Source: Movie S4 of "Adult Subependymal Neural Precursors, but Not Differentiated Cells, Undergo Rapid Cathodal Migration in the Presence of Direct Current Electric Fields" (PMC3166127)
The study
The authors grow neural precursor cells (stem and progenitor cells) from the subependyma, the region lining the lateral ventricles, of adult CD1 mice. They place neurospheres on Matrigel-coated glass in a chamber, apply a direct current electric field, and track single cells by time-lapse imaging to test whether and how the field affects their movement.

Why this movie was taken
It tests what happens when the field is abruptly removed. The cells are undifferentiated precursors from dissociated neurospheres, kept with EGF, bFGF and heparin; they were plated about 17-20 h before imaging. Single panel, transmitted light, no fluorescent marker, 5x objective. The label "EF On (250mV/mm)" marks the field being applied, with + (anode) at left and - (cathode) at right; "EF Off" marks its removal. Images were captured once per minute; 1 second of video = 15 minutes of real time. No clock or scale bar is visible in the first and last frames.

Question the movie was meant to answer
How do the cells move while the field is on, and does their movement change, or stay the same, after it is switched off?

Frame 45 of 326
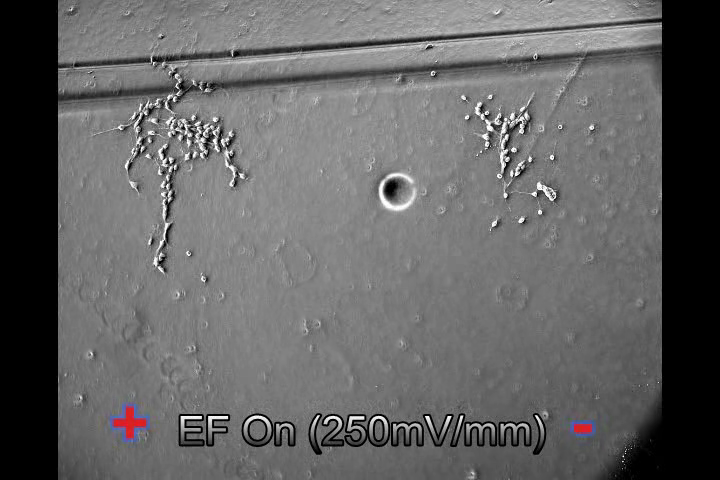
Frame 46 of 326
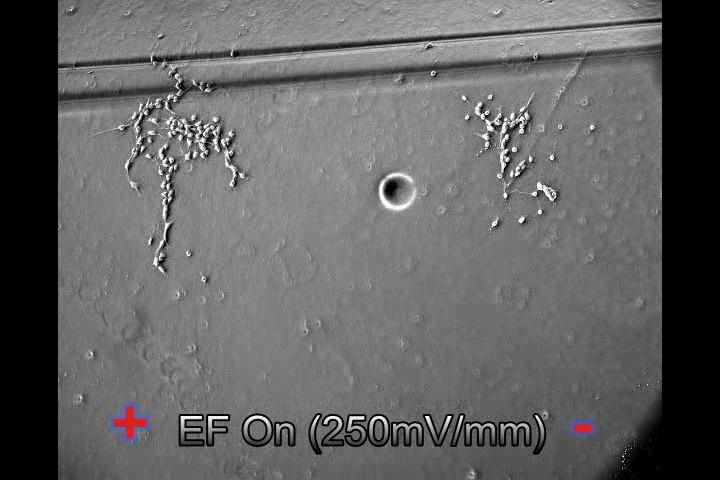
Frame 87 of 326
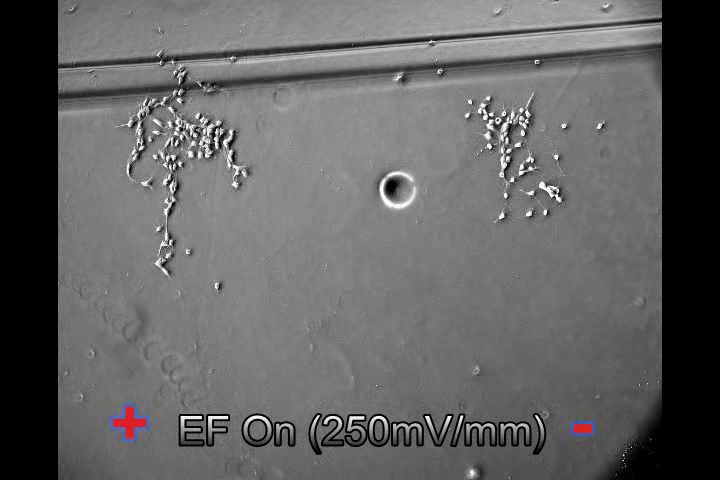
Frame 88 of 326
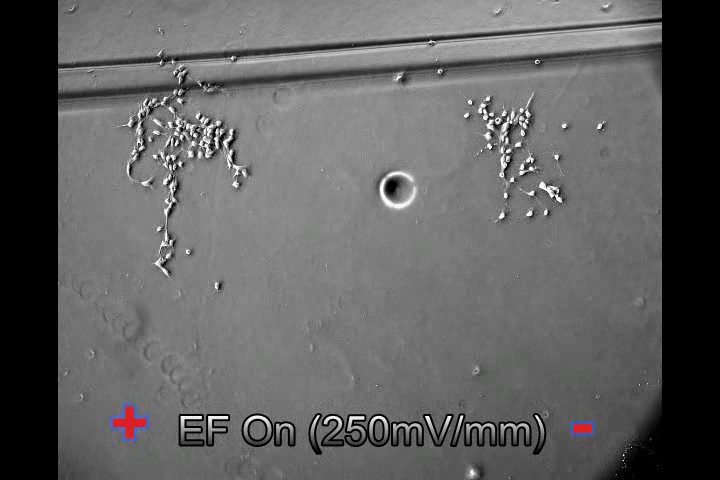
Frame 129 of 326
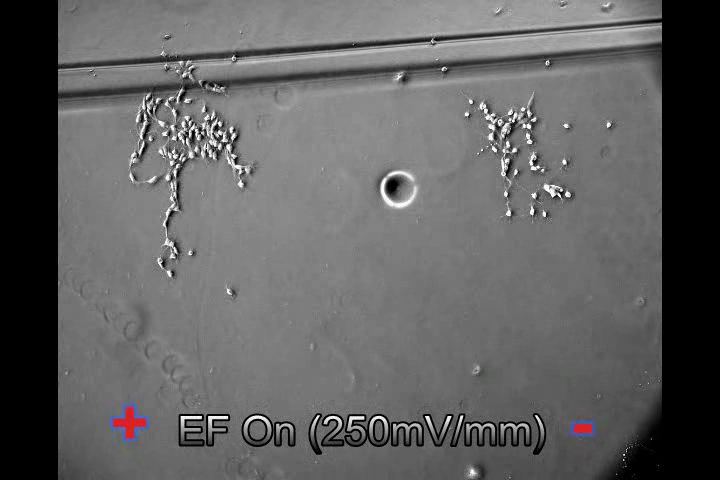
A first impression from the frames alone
The colony's cathode-facing tip barely advances while cells pack in behind it. Seen: the arm's tip keeps a splayed, protrusive, cathode-facing end for most of the field period. It advances only about two body lengths, against roughly six for the isolated cell. Meanwhile the anode-side strands draw in and the core and arm become crowded with cells. Inference: steering looks weakest where cells should have open matrix ahead, so the tip may be a strongly adherent or tethered leader that gates the cells behind. The colony would then be compressed by its own electrotaxis. Lack of space cannot explain the slow tip. This could also contribute to the falling average drift before removal, because more cells end up inside the jam. Alternatives are cell division or thinning of a multilayer, either of which would raise the visible cell number.

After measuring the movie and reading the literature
One colony's front lags; stuck leader not shown
In one colony of mouse neural precursor cells steered by an electric field, 7 of 10 tracks at the front were slower than the average of the cells behind, and cells gathered moderately behind it, but nothing shows that a stuck leader was holding them back, and other colonies did not behave consistently.

Does an electrically steered colony jam itself behind a stuck leader? The decisive tests, cutting the tip's contacts or measuring traction, cannot be run on a movie, and divisions were not counted. What follows is about movement only.

Drift along the field is 0.1 px or less. In the anode-side colony, 7 of 10 front tracks moved slower than 0.075 px/min; the mean was 0.077 against 0.126 for 36 tracks 20-80 px behind (p=0.035, one colony). The tip advanced about 14 px and the free cell 57 px. The core gained about 20-31% more detected cells, the rear lost more than half and spacing changed little. Net crossings into the core (+5) cover over half of the gain of about eight; division, detection or focus may supply the rest.

A stuck leader is not shown. The free cell was the fastest of the bright isolated cells; others ran 0.04-0.27 px/min. Three of 10 front tracks matched or beat the core, and in one event a tip cell overtook another. The core face away from the arm also advanced only about 13 px, so an arm-tip tether is not required. The colony did not shorten along the field, and the core's mean drift did not fall late in the field period while other groups' did, although most of those changes are within error.

Some measurements count against my reading. The arm-free face almost stopped after minute 96 while core cells kept moving, as a pile-up would produce. Front cells remained slower than core cells after the field went off (0.006 against 0.084 px/min), so the gap may have nothing to do with electrical steering.

The pattern is inconsistent elsewhere. Leaders were slower in S8 and modestly in S1, faster in S5 before reversal, and about equal or slightly slower after it. The second colony in S4 had a faster front, from few tracks. Without a field, S2 showed only slight outward edge drift.

The source paper already reports spaced outer-edge cells moving about twice as fast as core cells and blames obstruction; Fig 2, which plots this experiment, has no position map. A slow leading edge with a faster bulk is established in MDCK sheets (PMC10925272), and adhesive skin sheets retract at the front (PMC8307614). What remains new is one precursor colony with a slow front, cause unknown.

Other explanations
1. Tethered leader gates the cells behind, about 15%. For: 7 of 10 front tracks slow; tip splayed and protrusive; core face stalls late. Against: one tip cell overtakes; the arm-free face lags too; mean core drift did not fall with the field on (0.160, 0.127, 0.140); width not compressed. Decisive tests (cutting, traction) impossible here.
2. Crowding explains the falling drift before removal, under 10%. From minutes 80-120 to 120-160 drift changed: rear 0.101 -> 0.061, chain 0.116 -> 0.084, isolated 0.358 -> 0.127 (1 then 3 tracks), other colony 0.122 -> 0.098, core 0.127 -> 0.140. Most changes are within about 1.5 standard errors, so this shows no jam rather than proving its absence.
3. Weaker field response at the edge, as in epithelia, about 15%. For: S4 left, S8, weakly S1. Against: S5 first polarity, S4 right, and the gap remaining after the field is off.
4. Division or focus as the whole cause of packing, under 10%; as a part, not excluded.
5. Drift or repeated frames: excluded for x motion.

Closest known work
Nearest: PMC10925272 (opened, passages): MDCK sheets; every edge, including the leading one, moves more slowly than the bulk in the field, modelled as weaker sensitivity at the edge. Same: slow leading edge, faster bulk. Differs: cohesive epithelium. Left as new: only that one neural precursor colony can show this pattern.
PMC3166127 (source, opened): same cells; perimeter fast, centre slow. Differs: no front deficit reported.
PMC8307614 (opened, passages): strongly adhesive skin sheets resist the field and their leading edge retracts; weakly adhesive ones advance. Differs: retraction and damage, not seen here.
Not opened, search results only: PMC8962779 (epithelial response by position), PMC4333314 (fields promote neuroblast chain migration), PMC4413998 (same group's follow-up).

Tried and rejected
Wall-strip drift estimate failed with jumps up to about 30 px; replaced by a static landmark. First S1/S5/S8 position profile was exposed to static Matrigel specks; repeated with static spots removed, though residual specks may still slow S1 edges. The automatic 'isolated' zone mixed in debris, so individual tracks were used. Tracing origins of late core cells failed because tracks break. Crowding gives mixed signs: sparse cells are faster in S5 but slower in S1 and S8, so the paper's density rule was not reproduced uniformly. My earlier draft said the difference appears in field-driven motion; the field-off values do not support that, so it is withdrawn. Pixel size was not established.

